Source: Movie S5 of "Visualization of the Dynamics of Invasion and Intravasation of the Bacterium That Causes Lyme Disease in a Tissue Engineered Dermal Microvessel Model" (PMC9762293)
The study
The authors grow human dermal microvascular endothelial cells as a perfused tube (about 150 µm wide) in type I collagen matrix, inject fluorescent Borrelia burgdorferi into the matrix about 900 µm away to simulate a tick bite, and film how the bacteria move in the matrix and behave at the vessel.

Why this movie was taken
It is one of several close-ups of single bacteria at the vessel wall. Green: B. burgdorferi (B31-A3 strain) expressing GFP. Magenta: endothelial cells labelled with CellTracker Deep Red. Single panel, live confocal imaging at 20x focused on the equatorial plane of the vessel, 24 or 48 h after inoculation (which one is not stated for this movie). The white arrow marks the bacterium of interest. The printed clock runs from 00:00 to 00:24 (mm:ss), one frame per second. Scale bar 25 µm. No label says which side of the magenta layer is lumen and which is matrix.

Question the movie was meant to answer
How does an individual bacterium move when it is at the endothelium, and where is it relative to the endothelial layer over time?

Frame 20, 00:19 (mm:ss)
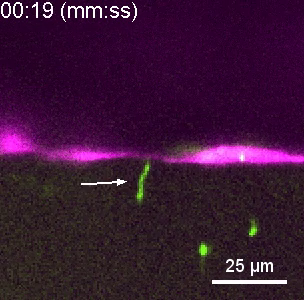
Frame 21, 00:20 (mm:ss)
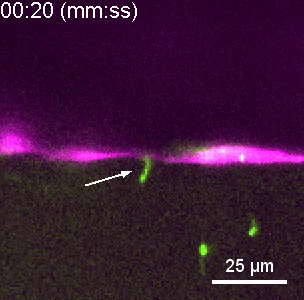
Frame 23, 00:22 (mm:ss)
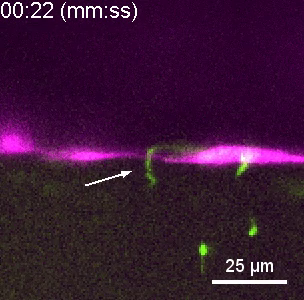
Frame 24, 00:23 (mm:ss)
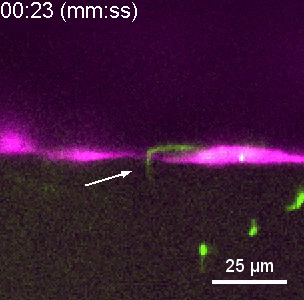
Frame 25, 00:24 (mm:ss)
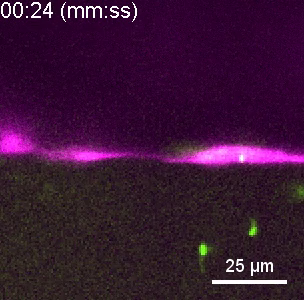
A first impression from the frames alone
A roughly 15 µm luminal arm appears while the matrix end stays almost still: a folded body may unfold through the wall. Frames: between 00:20 and 00:21 a luminal arm of about 15 µm appears, yet the matrix end stays at nearly the same depth and the matrix part becomes thinner and dimmer. My notes record almost unchanged summed GFP. A rigid forward slide of 15 µm should have pulled the roughly 10 µm matrix part through. Inference: the bright rod at 00:20 may have been a doubled-back body, with the 'free end' being a fold. One limb then ran through the passage and left a single strand behind. This would turn stored slack into fast penetration and change the reading of the earlier gather-and-extend cycles, which may load the body rather than be failed pushes. It weakens my note's simple 'leading half pushes through' account. An arm that was already luminal and swung into focus is the main rival.

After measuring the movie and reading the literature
Lyme bacterium may unfold through vessel wall
In one filmed crossing, a Lyme bacterium that looked about 10 µm long and twice as bright just outside a vessel appeared one second later as a 24 µm strand half inside it, with total fluorescence within about 20 percent, which could mean that a doubled-up body opened out through the gap between two cells or that a body tilted in depth swung into view.

The decisive tests cannot be made here: the movie has one plane, one frame per second and no labelled pole, and no other movie shows a folded body opening through a junction (0 of 5 opened). What follows concerns one bacterium and one crossing.

The marked Borrelia spends about 20 s at a gap between two endothelial cell bodies, alternately shortening into a bright knot and lengthening, then crosses. At 00:19 it is a 12.5 µm rod on the matrix side; at 00:20 it measures 10.2 µm; at 00:21 it is 23.9 µm, 15.3 µm of it luminal, and its matrix tip has shifted under 0.5 µm. The tip is still only in that step; it moved about 5 µm in the step before and 4 µm in the next. Matrix fluorescence per µm falls from 2598 to 1364. Summed GFP goes 32.5k, 26.4k, 31.2k: similar, but with an 18% rise when the arm appears. A stationary bacterium is steady and saturation is negligible. The reader's refutation test, density not falling, did not refute the idea.

So roughly the same amount of bacterium is packed into half the projected length. Folding or tilt in depth could do this. Free swimmers also shorten and brighten, so brightness cannot decide. For folding: the rod at 00:19 is sharp along its length, and loops or paired lobes are visible at 00:01 and 00:08. For tilt: at 00:20 the upper half is wide and dim, so part of the body is probably out of plane. Against a simple hairpin: earlier rods reach 2.3 to 3.1 times single-strand density and 00:06 only 1.24. I give folding about 45% and tilt about 33%.

Of two other crossings measured, one supports a compact-to-long change: in Movie S7 12.4 µm becomes 32 µm with the sum going from 9.1k to 11.6k, although the sum wanders widely earlier. Movie S6 fails. An arm already luminal is unlikely at 00:19, but luminal signal may be clipped, so the bound is soft.

Cause is untested. Nothing shows stored slack driving penetration or earlier cycles loading the body; ordinary swimming of one limb would suffice.

Fig. S5a appears to print this field, as back-and-forth motion before transmigration; the passages I read track midpoints and do not discuss folding. Fig. 2, including a transmigration panel, was not opened. The nearest paper opened shows a mid-folded Borrelia near a capillary in fixed mouse skin; intravital work shows a final burst through junctions outward. What remains new is a live one-second change at a junction, possibly an unfolding, in one cell.

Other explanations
1) Unfolded or partly bent body tilted in z, then coming into plane (about 33%). For: S2 tracks shorten and brighten (e.g. 280 frames, L 11-28 px, r(L,sum) -0.15, r(L,density) -0.73; density contains L, so part of that r is built in); frame 21 blur. Against: at 00:19 a 24 µm body projecting to 12.5 µm would span about 20 µm in z, yet the rod is sharp throughout. That test is weak: the focus reference is another movie at unknown depth, with mixed fits (S3 frame 9: 1.1, 4.9, 1.3 µm; frame 17: 4.2, 3.5, 2.7 µm), and it does not cover 00:20.
2) Arm already luminal and swung into focus (about 8%). Against: at 00:19 32.5k is already in the matrix, equal to the later whole; at 00:20 the deficit is about 15% (3-4 µm of body). For: luminal signal may be clipped, so this bound is soft. The faint smear further right (frames 17-19, 21, 22) coexists with a full-sum target in frames 17 and 22, and a second bacterium appears there at 00:22, so it is probably that one.
3) Two bacteria overlapped then in line, or a pre-division cell bending at its middle (about 7%). For: 24 µm exceeds the paper's typical 10-20 µm. Against: frame 7 has the same sum as one strand of 18.8 µm.
4) Rigid 15 µm slide (about 4%). Against: matrix end stays and density halves.
5) Display, bleaching or saturation artefact (about 3%). Against: steady stationary bacterium, almost no saturation in frames 20-24.

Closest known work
Nearest: PMC12546650 (opened in passages), volume EM of mouse skin: near blood capillaries one B. burgdorferi was a 'mid-folded cylinder enclosed by an outer membrane', called atypical; paracellular and transcellular lymphatic entry; wriggling and lunging proposed to shape endothelial membrane. Same: mid-folded body near a vessel. Differs: fixed tissue, no opening, that cell not crossing.
PMC2408724 (opened in passages): intravital escape FROM vessels, end-first, mostly at junctions, back-and-forth then a final burst ascribed to release of partial adhesion; flexing also reported. Differs: outward, minutes, no fold in the passages.
PMC7921401 (opened in passages): adhesion bonds tied to wriggling and lunging.
PMC12061299, PMC4686178, PMC2542414: opened in passages; no fold found there.
PMC11792520: abstract only. PMC3286914 (gelatin motility, lunging) not available; a lead from memory only.
Left as new: a live, one-second change from compact to half-luminal at an endothelial junction, possibly an unfolding, in one cell.

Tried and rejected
Automatic segmentation in the main movie: cut the arm and was affected by the white arrow; replaced by hand centrelines, which are subjective. Length/density anticorrelation as proof of folding: rejected, because S2 free swimmers give it too (simple tracker, out-of-focus bodies, many saturated pixels) and because density contains length; the S7 r = -0.73 has the same flaw. Conservation of sum: failed in S6, holds in S7 only for the final transition. Luminal smear as hidden arm: judged unlikely. Focus width as a depth gauge: usable only as a rough check. Seven literature searches found no spirochete unfolding through a junction; not exhaustive.

